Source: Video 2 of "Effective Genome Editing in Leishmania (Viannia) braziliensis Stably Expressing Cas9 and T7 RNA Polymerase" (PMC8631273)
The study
The authors adapt a plasmid so that Cas9 and T7 RNA polymerase can be integrated in the genome of the parasite Leishmania braziliensis M2903, and test the system by editing PF16, which encodes a protein of the central apparatus of the flagellar axoneme.

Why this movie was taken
To track the flagellum tip in individual living promastigotes of three lines: parental (Lb C9/T7), PF16 knockout (ΔPF16), and complemented (a PF16::mNeonGreen copy put back at the original locus). Parasites were left to settle for at least 20 min before filming. Greyscale transmitted-light images, no fluorescence shown; the blue dot is the tracking mark on the flagellum tip. Three panels side by side, presumably parental, knockout, complemented from left to right (caption order C1, C2, C3; the panels are not labelled). About 20 frames per second; printed clock from 0.000 to 2.900 s. Scale bar 10 µm by the video caption, but 5 µm in the matching figure, so the scale is unsure.

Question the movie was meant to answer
How does the flagellum tip move over time in each of the three lines, and do they differ?

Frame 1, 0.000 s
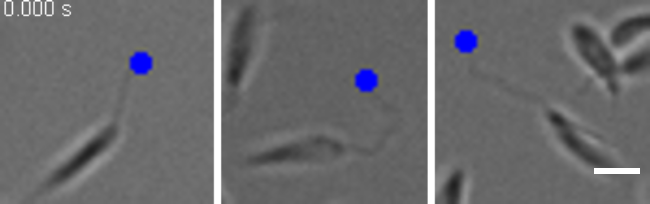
Each *Leishmania* promastigote has a slender body and one flagellum, which emerges from a pocket at the anterior end. Its axoneme is normally 9+2: dyneins slide the nine outer doublets against one another, and the central pair, acting through the radial spokes, helps coordinate which dyneins pull and when, turning sliding into travelling bends. In trypanosomatids generally, waves running from tip to base pull the cell forward flagellum-first, while base-to-tip beats reorient it. PF16 belongs to the central apparatus; in *Chlamydomonas*, its loss destabilises one central microtubule and paralyses the flagellum. The experiment asks whether losing PF16 disrupts tip movement here, and whether restoring the gene rescues it.

At time zero, all three tracked cells carry an extended flagellum, so the presumed knockout can still build one without PF16. Its flagellum curves sharply and turns back over the cell's anterior end, whereas the presumed parental flagellum is nearly straight and the presumed complemented one bends gently, mostly toward its tip. The knockout's curve could be a fixed bend in a poorly beating axoneme or one phase of a normal stroke. A single instant cannot separate these, so no motility difference is established yet; what matters next is whether bends travel and the tip sweeps.

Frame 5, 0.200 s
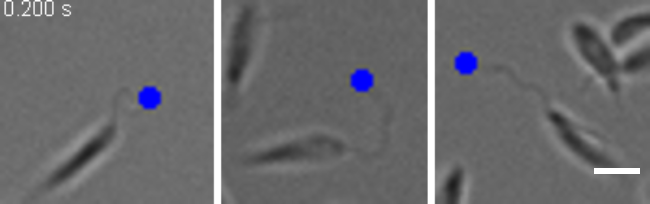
The presumed parental axoneme is beating actively. Its tip drops toward the cell, swings back out by 0.150 s and drops again by 0.200 s, while the flagellum goes from nearly straight to a tight hook. That reversal needs dynein activity to switch between sides of the axoneme. The shape nearly recurs after about 0.15 s, but *L. mexicana* beats tip to base at about 20–25 Hz (PMC7595685), as fast as the frame rate or faster, so a similar beat would be aliased and this is not a reliable frequency.

The presumed knockout tip shifts by no more than about 0.2 of a scale bar, yet the flagellum behind it clearly changes shape. Its main turn goes from mid-shaft at 0.050 s to nearer the cell by 0.200 s, and the body tilts about 5° at 0.100 s. The curve keeps its direction throughout, which favours a persistent one-sided bend over a phase of a normal stroke, but the axoneme is not frozen; weak, poorly coordinated sliding or passive flexing could explain it.

The presumed complemented flagellum develops several bends and its tip travels about half the scale bar, less than the parental tip but more than the knockout's, hinting at rescue. No cell body swims away despite beating, probably because the cells have settled on the surface.

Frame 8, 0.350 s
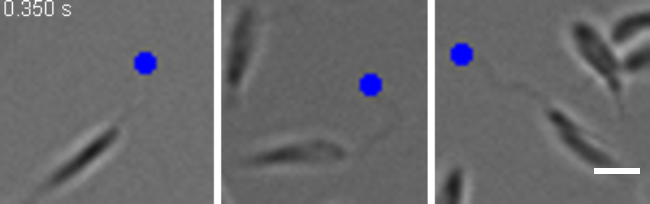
The presumed parental axoneme keeps cycling between bent and extended states. The tip stays close to the cell's anterior end through 0.300 s, then is thrown outward by almost a scale-bar length within one frame, straightening the flagellum. Full extension now returns after about 0.20 s rather than 0.15 s, so the earlier near-recurrence was not a stable period, as expected if the beat is too fast for this frame rate.

The presumed knockout flagellum is reshaped again, this time outward: its base-side half straightens and the sharp turn ends up farther from the cell, while the tip holds still and then shifts by only about a fifth of the scale bar. This argues against a rigid, fixed bend. Some dynein-driven sliding probably persists without being organised into a full stroke, although the body visibly flattens at 0.300 s, so its rocking could also flex the flagellum passively.

The presumed complemented tip swings by over half the scale bar in one frame, then partly reverses as its bends change, supporting restored beating. Wave direction remains unresolved.

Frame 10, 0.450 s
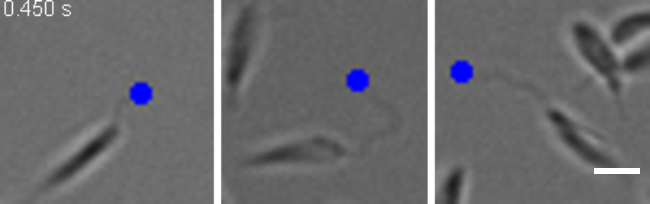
The presumed parental axoneme reverses its bend within one frame. At 0.350 s the flagellum leaves in line with the body and bends near its tip; by 0.400 s its base leaves at an angle and the outer part curves the opposite way. By 0.450 s the tip is drawn back toward the cell, about two-thirds of a scale bar in all. This fits dynein activity switching sides along the shaft.

The presumed knockout tip drifts steadily one way, by about 0.3 of a scale bar, while the sharp turn relaxes into a rounder loop and a slight opposite curve appears near the base. The anterior end of its body hardly moves, so body rocking is a weaker explanation. Residual, poorly coordinated dynein sliding is more likely, though elastic recoil is possible; the main bend does not reverse.

The presumed complemented flagellum smooths from several bends into a gentle arch, its tip moving only slightly farther than the knockout's. Over this short interval, tip displacement alone therefore does not demonstrate rescue; the earlier larger swings remain its main support.

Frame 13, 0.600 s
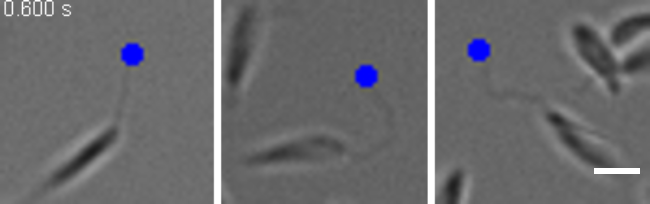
The presumed complemented axoneme now reverses its bend in the outer half, good evidence that it beats actively. The gentle arch of 0.450 s gains an opposite bend toward the tip by 0.500 s, which then sharpens and lies nearer the cell by 0.550 s while the arch is confined nearer the base. This fits bends starting distally and moving toward the cell, the direction that drives forward swimming in trypanosomatids, but undersampling could mimic it. The tip travels about 0.6 of a scale bar.

The presumed parental tip stays near the cell until 0.550 s, then springs out by about two-thirds of a scale bar in one frame as the flagellum extends. The short pause may simply reflect sampling similar beat phases.

The presumed knockout flagellum keeps the small opposite curve near its base at 0.500 s, by about 20°, but loses it by 0.600 s as the shaft smooths into a broad arc; its tip shifts only about 0.2 of a scale bar. Without PF16, any remaining dynein sliding probably reshapes the curve locally but fails to switch the main bend. Shape thus separates knockout from complemented better here than displacement did.

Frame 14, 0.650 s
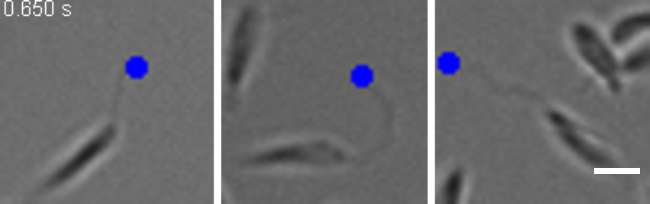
The presumed complemented axoneme shows the largest movement of this interval. The sharp outer bend seen at 0.600 s opens out, and the tip sweeps away from the cell by about 0.7 of a scale bar, leaving the flagellum almost fully extended with only shallow curves. Undoing a bend this quickly after reversing it fits dynein activity switching sides, and strengthens the case for rescue. Whether the bend ran toward the base or relaxed in place cannot be told from one frame.

The presumed parental tip moves less, about 0.3 of a scale bar, as the extended flagellum starts to curve near its tip, probably an early phase of the next bend. For this one step, the complemented tip outruns the parental one, so phase matters when comparing single displacements.

The presumed knockout flagellum keeps the same broad arc, and its tip shifts by only about 0.1 of a scale bar. Its curve still does not reverse, consistent with poor switching without PF16.

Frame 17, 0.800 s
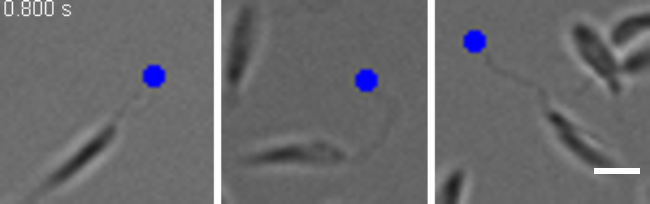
The presumed parental axoneme keeps beating even though its tip moves little. It carries several short bends at 0.700 s, is smoother and extended at 0.750 s, and is wavy again at 0.800 s, while the tip shifts by only about 0.1 to 0.3 of a scale bar per frame. Opposite bends along one shaft can largely cancel at the tip, so tip tracking alone underestimates dynein activity here.

The presumed complemented flagellum first smooths into an arch with almost no tip movement. Its tip then sweeps about 0.6 of a scale bar in one frame as the arch gives way to alternating bends, which remain at 0.800 s, one close to the base. Repeated bend formation further supports rescue.

The presumed knockout tip moves less than 0.1 of a scale bar per step. Its base-side half straightens and the turn sits farther out, much as at 0.350 s, but the curvature keeps its direction. Weak sliding without switching, or passive flexing, remains possible.

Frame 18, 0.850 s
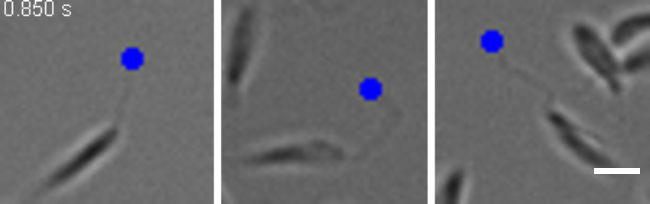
The presumed parental axoneme replaces its short alternating bends with one shallow curve, and the tip swings sideways by about 0.6 of a scale bar. The flagellum now leaves the body at an angle instead of roughly in line with it, while the body's anterior end hardly moves. Active bending near the base therefore probably swings the whole shaft. With fewer opposing bends to cancel at the tip, dynein-driven motion shows up again as tip displacement, as the last note suggested.

The presumed complemented tip is drawn about 0.4 of a scale bar toward the cell as the flagellum's bends rearrange, consistent with continued beating; their direction of travel is unresolved.

The presumed knockout's broad arc tightens into a sharper turn in its outer half, and its tip shifts about 0.2 of a scale bar. The shaft still curves the same way, so its shape can change without the bend reversing. Weak residual sliding or passive flexing both still fit.

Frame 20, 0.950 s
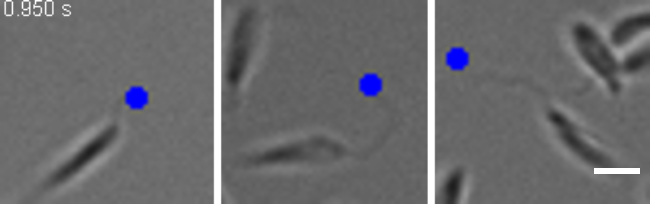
The presumed parental axoneme goes through a bending phase spread over two frames. A bend forms near the tip by 0.900 s while the shaft nearer the cell stays fairly straight. By 0.950 s the tip lies only about three-quarters of a scale bar from the cell's anterior end, half its earlier distance. The flagellum cannot shorten this fast, so it is probably folded into a tight bend or partly out of focus. A bend appearing distally first fits a tip-to-base wave, but undersampling prevents proof.

The presumed complemented flagellum opens its bends and extends by 0.900 s, then swings sideways as an arch forms toward its base with a slight opposite curve near the tip. Its tip moves almost half a scale bar in each step, so beating is sustained.

The presumed knockout tip holds still, then shifts about 0.1 of a scale bar, while the sharp outer turn relaxes into a broad arc of unchanged direction. This flagellum has so far moved among several shapes with the same overall turn, consistent with weak sliding, or passive flexing, without a switch of the main bend.

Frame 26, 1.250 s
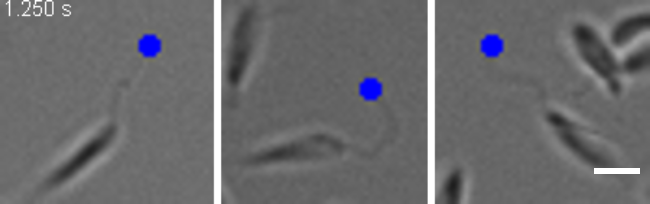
The presumed parental axoneme passes through one bent and one extended phase, its tip moving 0.5 to 1.1 scale bars every frame. At 1.050 s the outer flagellum hooks over while the shaft nearer the cell stays fairly straight; by 1.100 s the tip lies close to the body. It then springs out to full extension at 1.200 s, and a tight kink sits mid-shaft by 1.250 s. At 1.000 and 1.150 s the visible shaft looks straight but only a little over half its extended length, so the outer part is probably folded or out of focus. The track may therefore include out-of-plane bending, or mark the last visible point.

The presumed complemented axoneme repeats its arch-to-reversal sequence: the arch of 0.950 s is confined nearer the cell by 1.050 s while the outer half turns sharply the opposite way. Its tip is drawn in then, goes back out by 1.150 s and in again by 1.250 s, up to half a scale bar per step, so dynein switching recurs, but more gently than in the parental flagellum here.

The presumed knockout tip merely jitters by up to 0.2 of a scale bar around one spot, yet the shaft behind it takes a stepped shape, turning near the base and again farther out, most clearly at 1.100 s, before returning to the same-sided arc. Its body tilts about 5° at 1.150 s, so weak sliding or rocking could both contribute; the main bend still does not switch.

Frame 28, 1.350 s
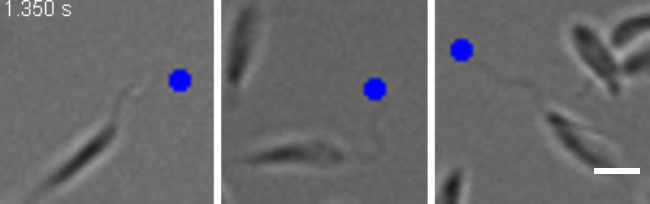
The presumed parental axoneme swings its outer part sideways, and the tip moves about a full scale bar in two steps while staying nearly as far from the cell. The mid-shaft kink is gone at 1.300 s and returns at nearly the same place at 1.350 s, so bends are probably being made and cleared repeatedly; at this frame rate, it need not be one stationary bend.

The presumed complemented flagellum opens its alternating bends, carrying the tip outward by about 0.3, then 0.4 of a scale bar, consistent with sustained beating.

The presumed knockout axoneme shows its clearest opposite bend so far although the tip hardly moves. At 1.300 s it turns sharply near the cell; at 1.350 s the shaft hooks round near the base, then curves back the other way by roughly 40° in mid-shaft. Between these frames the anterior end shifts and the body rotates about 10° and flattens. A neighbouring cell in the same field stays still, so flow or vibration is unlikely. Weak, local sliding could bend the shaft and swing the body, or body rocking could flex a shaft whose tip is lightly stuck. The overall turn keeps its direction, so even this local reversal does not become a stroke.

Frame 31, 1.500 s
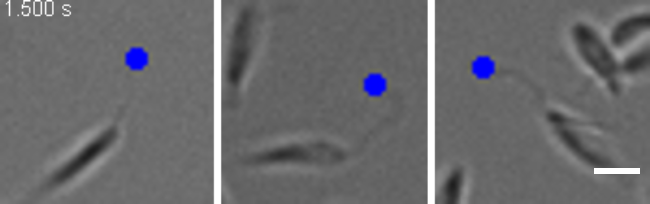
The presumed parental axoneme keeps making and clearing its mid-shaft kink. The kink is gone at 1.400 s, back at 1.450 s and gone again at 1.500 s, while the tip jumps by about 0.9, 0.8 and 0.5 of a scale bar. Since 1.250 s it has appeared in every second frame, which suggests regular dynein switching. However, recurrence every 0.1 s could mean 10 beats per second or an alias of a faster rate.

The presumed complemented flagellum merges its alternating bends into one arch, drawing its tip about 0.6 of a scale bar toward the cell over three steps. This is slower and smoother than the parental motion here. A thin line also lifts away from the side of its body from near the anterior end, clearest at 1.450 s; it could be a second flagellum, as in a dividing cell, or a neighbour's.

The presumed knockout flagellum loses its mid-shaft counter-curve and straightens nearer the cell while its turn shifts outward, as at 0.350 and 0.800 s, yet its tip moves barely 0.1 of a scale bar per step. The body stays nearly still this time, so rocking explains this reshaping poorly. Weak residual sliding or elastic recoil is more likely, still without a switch of the main bend.

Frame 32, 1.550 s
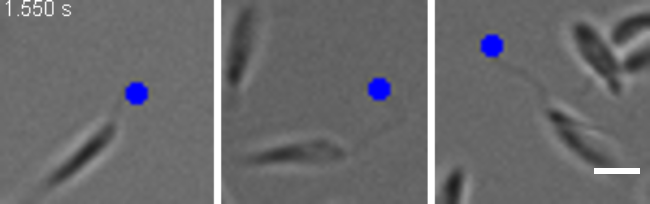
The presumed complemented axoneme reverses its bend again in the outer half. The single arch of 1.500 s stays nearer the cell while the outer part now turns the opposite way, swinging the tip sideways by about half a scale bar. This repeats the change at 0.450 to 0.500 s, so dynein switching seems to recur, further supporting rescue. A new bend appearing distally fits a tip-to-base wave, though its travel is not resolved.

The presumed parental tip is drawn about three-quarters of a scale bar toward the cell, leaving only a short visible shaft; the outer flagellum is probably folded or out of focus. No extended, mid-shaft-kinked shape returns, so the every-second-frame pattern was probably a sampling coincidence or alias rather than a steady 10 Hz beat.

The presumed knockout flagellum sharpens its outer turn beyond a straighter base-side half, but its tip shifts only about 0.1 of a scale bar and the curvature keeps its direction, consistent with weak sliding without switching.

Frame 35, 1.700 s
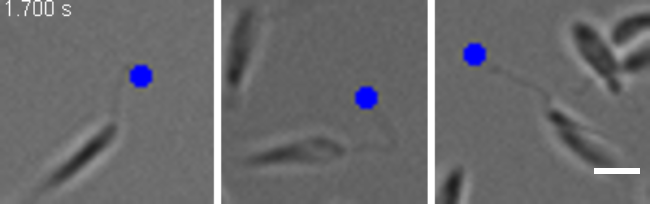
The presumed parental axoneme passes from a folded phase through extension into a new outer bend. Its visible shaft stays short at 1.600 s, then the tip springs outward by just over a scale bar to full extension at 1.650 s. By 1.700 s the outer part hooks over beyond a fairly straight shaft, pulling the tip back by about 0.9. This again fits bends starting distally, though one frame cannot show travel.

The presumed knockout tip drifts only about a third of a scale bar in total, yet its sharp turn loosens and re-forms over half a scale bar to one side as the base-side shaft swings toward the body's axis. The body barely moves, so weak dynein sliding explains this better than rocking. Tip tracking understates it, but the bend still does not reverse.

The presumed complemented axoneme smooths into an arch, regains alternating bends at 1.650 s, then opens out. Its tip retraces its path before moving about 0.4 outward, showing sustained but gentler beating.

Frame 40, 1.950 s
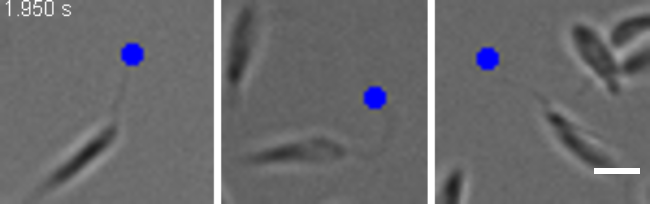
The presumed parental axoneme completes one large stroke, then appears to settle into a low-amplitude phase. The outer hook of 1.700 s gives way to a short, probably folded shaft at 1.750 s. The tip then springs out by about 1.3 scale bars, the largest single step so far, leaving an extended flagellum kinked only near its base. A bend seen first distally and later at the base fits a tip-to-base wave, though these could be different bends. Afterwards the shaft keeps shallow curves and the tip moves only 0.2 to 0.3 of a scale bar per frame. Beating may have weakened briefly, or successive frames caught similar phases.

The presumed complemented flagellum also moves gently, drawing its tip in by about half a scale bar over four steps as its alternating bends smooth out.

The presumed knockout tip stays within about 0.2 of a scale bar while its sharp turn relaxes into the familiar same-sided arc. Here, displacement separates the lines only during the parental stroke; the knockout's persistent one-sided curve remains the steadier difference.

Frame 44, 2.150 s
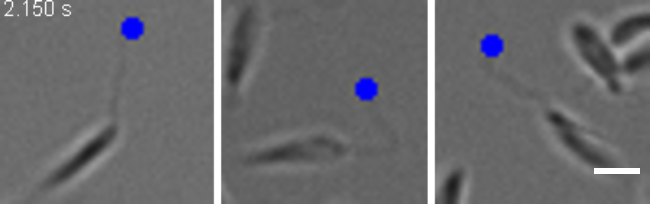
The presumed complemented axoneme leaves its gentle phase and reverses its outer bend again. A single arch at 2.000 s is confined closer to the cell by 2.050 s, while the outer part turns the opposite way. The near-base arch then flattens, and by 2.150 s the shaft is almost straight with a new turn near the tip. This repeat of the arch-to-reversal sequence fits bends starting distally and moving toward the base, although undersampling still prevents proof. Its tip moves 0.3 to 0.75 of a scale bar per step, supporting recurrent dynein switching and rescue.

The presumed parental flagellum swings sideways and back, then extends, with its tip moving up to about 0.6 of a scale bar. Its quiet spell was therefore brief, or successive frames had caught similar phases.

The presumed knockout flagellum straightens nearer the cell and sharpens its outer turn while the body stays nearly still. Its tip shifts at most 0.2 of a scale bar per step, and the curvature keeps its direction, again consistent with weak sliding without switching.

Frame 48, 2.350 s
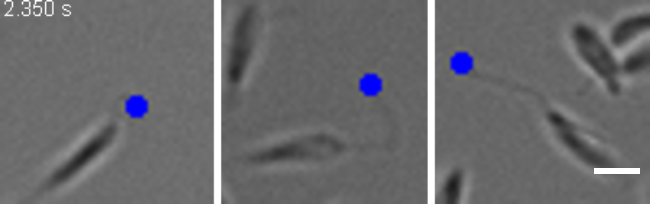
The presumed complemented axoneme pauses, then makes its largest tip sweep so far, the strongest displacement evidence yet for rescue. Its tip stays put between 2.200 and 2.250 s, then swings outward by about one scale bar in a single frame. The flagellum is left extended beyond a bend close to its base, and holds nearly that shape at 2.350 s. The turn near the tip at 2.150 s followed by this basal bend fits tip-to-base travel, but the bend is not seen passing through mid-shaft.

The presumed parental tip is drawn about a scale bar toward the cell by 2.200 s and farther in by 2.250 s, comes partly back out at 2.300 s, then ends just beyond the anterior end, so beating continues. The short visible shaft is probably folded or out of focus; a faint hook at 2.350 s favours folding.

The presumed knockout tip shifts by at most about 0.15 of a scale bar per step while its sharp turn opens into the familiar same-sided arc. Weak sliding or elastic recoil could do this; switching still appears absent.

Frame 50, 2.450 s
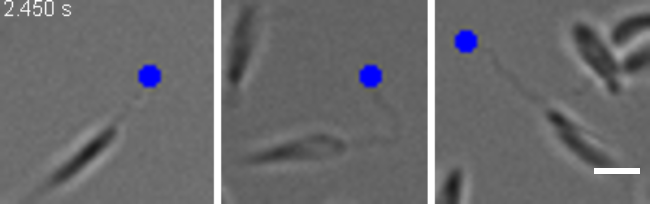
The presumed complemented axoneme runs through its arch-to-reversal sequence once more, strengthening the evidence that dynein switching recurs once PF16 is restored. The bend near the base at 2.350 s is replaced by an arch of the opposite sense at 2.400 s. By 2.450 s that arch lies nearer the cell and the outermost part turns the other way. Its tip swings inward and back out by about two-thirds of a scale bar per step. Bends appearing at the tip again fit tip-to-base waves, though travel remains unresolved.

The presumed parental tip barely moves at first, then springs out by about 0.8 of a scale bar, revealing a longer, wavy shaft. This supports folding or defocus, not true shortening.

The presumed knockout tip drifts only about 0.1 of a scale bar per step as its arc sharpens again. A faint counter-curve near the tip is too slight to count as a reversal, so weak sliding or passive flexing still fits.

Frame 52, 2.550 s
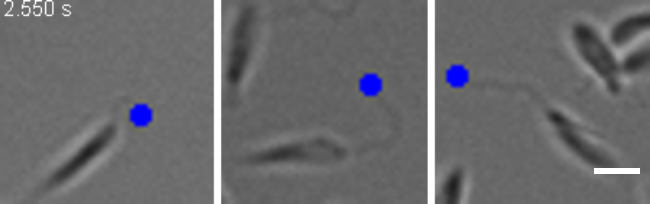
The presumed complemented axoneme swings its outer flagellum sideways, then concentrates bending near the cell, consistent with continuing tip-to-base waves after PF16 is restored. Its tip sweeps about two-thirds of a scale bar as a broad arch forms by 2.500 s. By 2.550 s the main bend lies tighter and slightly closer to the cell, with a straighter shaft beyond it, while the tip moves only about 0.3. That small shift suggests one bend travelling inward, though aliasing is still possible.

The presumed parental tip first moves about 0.2, then is drawn about 0.7 of a scale bar toward the cell. The shaft now visibly rises from the anterior end and hooks over, so folding by active bending is the better explanation for this short reach, rather than defocus alone.

The presumed knockout tip shifts about 0.2, then 0.1, while its turn opens into the same-sided arc. Its anterior end also moves slightly at first and its body flattens, so rocking could explain part of this step; bend switching still appears absent.

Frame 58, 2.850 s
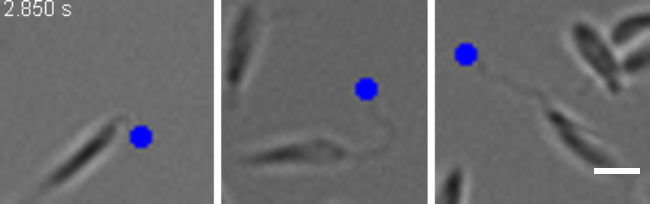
The complemented axoneme keeps beating, and its tip appears to trace a slow, smooth sweep. The tip swings to one side until 2.650 s, returns by 2.800 s and sets off again, moving 0.3 to 0.7 of a scale bar per step except for a brief pause at the turn. The arch near the cell flattens at 2.650 s as the outer part curves, then re-forms, fitting recurrent dynein switching with PF16 restored. The roughly 0.25 s cycle need not be a true 4 Hz beat: a beat near 24 Hz, within the range known for *L. mexicana* (PMC7595685), would look the same at 20 frames per second.

The presumed parental flagellum stays hooked close to the anterior end, its tip moving at most about a quarter of a scale bar per step. The visible hook changes shape between frames, so bending probably continues while folded; a temporary weakening of the beat is also possible.

The presumed knockout tip stays within about 0.2 of a scale bar, and its same-sided curve only tightens slightly. Parental and knockout displacement therefore nearly match here, so only the longer record separates them: the parental axoneme repeatedly made large strokes and reversed bends, whereas the knockout formed only brief local counter-curves, never a stroke.

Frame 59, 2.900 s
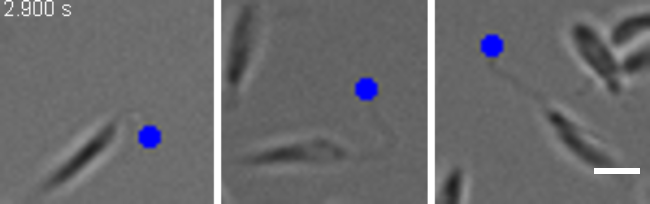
The complemented axoneme is still beating as the record ends. The arch close to the cell flattens into a nearly straight shaft while the outermost part turns the opposite way, and the tip sweeps about 0.6 of a scale bar. This resembles the shape at 2.150 s and again fits bends starting distally, with dynein switching recurring once PF16 is restored.

The presumed parental flagellum stays hooked close to the anterior end, its tip shifting about 0.2. The presumed knockout tip does not measurably move, yet its turn sharpens between straighter segments without reversing, so some weak sliding or passive flexing persists.

Over the whole record, the parental and complemented tips sweep repeatedly, by median steps of about 0.4 and 0.3 of a scale bar, while the knockout's median is about 0.1, the smallest step the track resolves. The complemented bends also reappear, on average, nearer the cell from frame to frame, which favours tip-to-base waves. This supports PF16 being needed for organised bend switching rather than for building the flagellum, as in *L. mexicana*, where PF16 mutants keep a long but paralysed flagellum (PMC6615630). With one settled cell per line, presumed panel order and 20 frames per second, beat frequency and true wave direction remain unproven.

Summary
A *Leishmania* promastigote bends its flagellum when axonemal dyneins slide the outer doublets. In other flagellates, the central apparatus, which contains PF16, helps coordinate which dyneins act; in *L. mexicana*, losing PF16 leaves a long but paralysed flagellum (PMC6615630). All three tracked cells stayed in place, probably settled on the surface.

The presumed parental flagellum cycled between bent and extended states. It reversed its bend at 0.350–0.450 s, made and cleared a mid-shaft kink at 1.250–1.500 s, and threw its tip about 1.3 scale bars outward between 1.750 s and the next frame. From about 2.55 s it stayed hooked near the cell.

The presumed knockout built an extended flagellum whose overall turn kept one direction from 0.000 to 2.900 s, by roughly 100–170° where it could be traced. It was not frozen: the turn moved along the shaft, the body rocked at times, and brief local counter-curves formed, the largest about 40° at 1.350 s. Weak, uncoordinated sliding probably does this, although passive flexing remains possible.

The presumed complemented flagellum repeatedly turned an arch into opposite bends (0.450–0.600, 0.950–1.050, 1.500–1.550, 2.000–2.150 and 2.350–2.450 s), as expected if dynein switching had been restored.

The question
The movie answers partly. The presumed parental tip swept widely and irregularly, with a median of about 0.4 scale bar per frame and many steps of 0.5–1.3. The presumed knockout tip stayed within an area about half a scale bar across, with a median step of about 0.1, the smallest the track resolves, and no stroke. The presumed complemented tip swept repeatedly but usually more gently (median about 0.3), with one jump of about one scale bar between 2.250 and 2.300 s. Comparing 0.000, 0.650, 1.350, 2.150 and 2.900 s shows the knockout tip staying in one small area while the other two move widely.

These cells therefore differ, and complementation appears to restore beating. The study's companion video, labelled C1 to C3 in the same caption order, shows a nearly still knockout field between two active ones, which supports the presumed panel order. One tracked cell per line and 20 frames per second leave population differences, completeness of rescue, beat frequency and wave direction unproven.

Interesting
First, the knockout flagellum changes shape while its tip barely moves, the tip returning to the same place at 2.150 and 2.900 s. A neighbouring cell stays still, so flow or vibration is unlikely, and weak, uncoordinated sliding is my leading explanation (moderate confidence). A tip lightly stuck to the glass could also confine it. Filming free-swimming cells or using non-adhesive glass, plus dynein inhibition or reactivating demembranated cells with and without ATP, would separate these.

Second, the complemented bends shift toward the cell by about 8% of the flagellum's visible length per frame on average, and the pattern recurs about every 0.25 s. This favours tip-to-base waves (moderate confidence). *L. mexicana* beats tip to base at 20–25 Hz and base to tip at about 5 Hz (PMC7595685). A 24 Hz tip-to-base beat would look like this at 20 frames per second, whereas a 5 Hz base-to-tip beat would appear to run outward; a 16 Hz base-to-tip beat could still mimic it. Filming at several hundred frames per second and plotting curvature along the shaft would show whether bends travel.

Third, complemented sweeps are usually gentler than parental ones. The tag, PF16 dose or simple cell variation could explain this (low confidence), and a thin line leaving this cell's body at 1.400–1.500 s raises the chance that it was dividing. The parental cell's own late quiet phase also favours caution. Measuring many cells, PF16 abundance and an untagged add-back would test it.

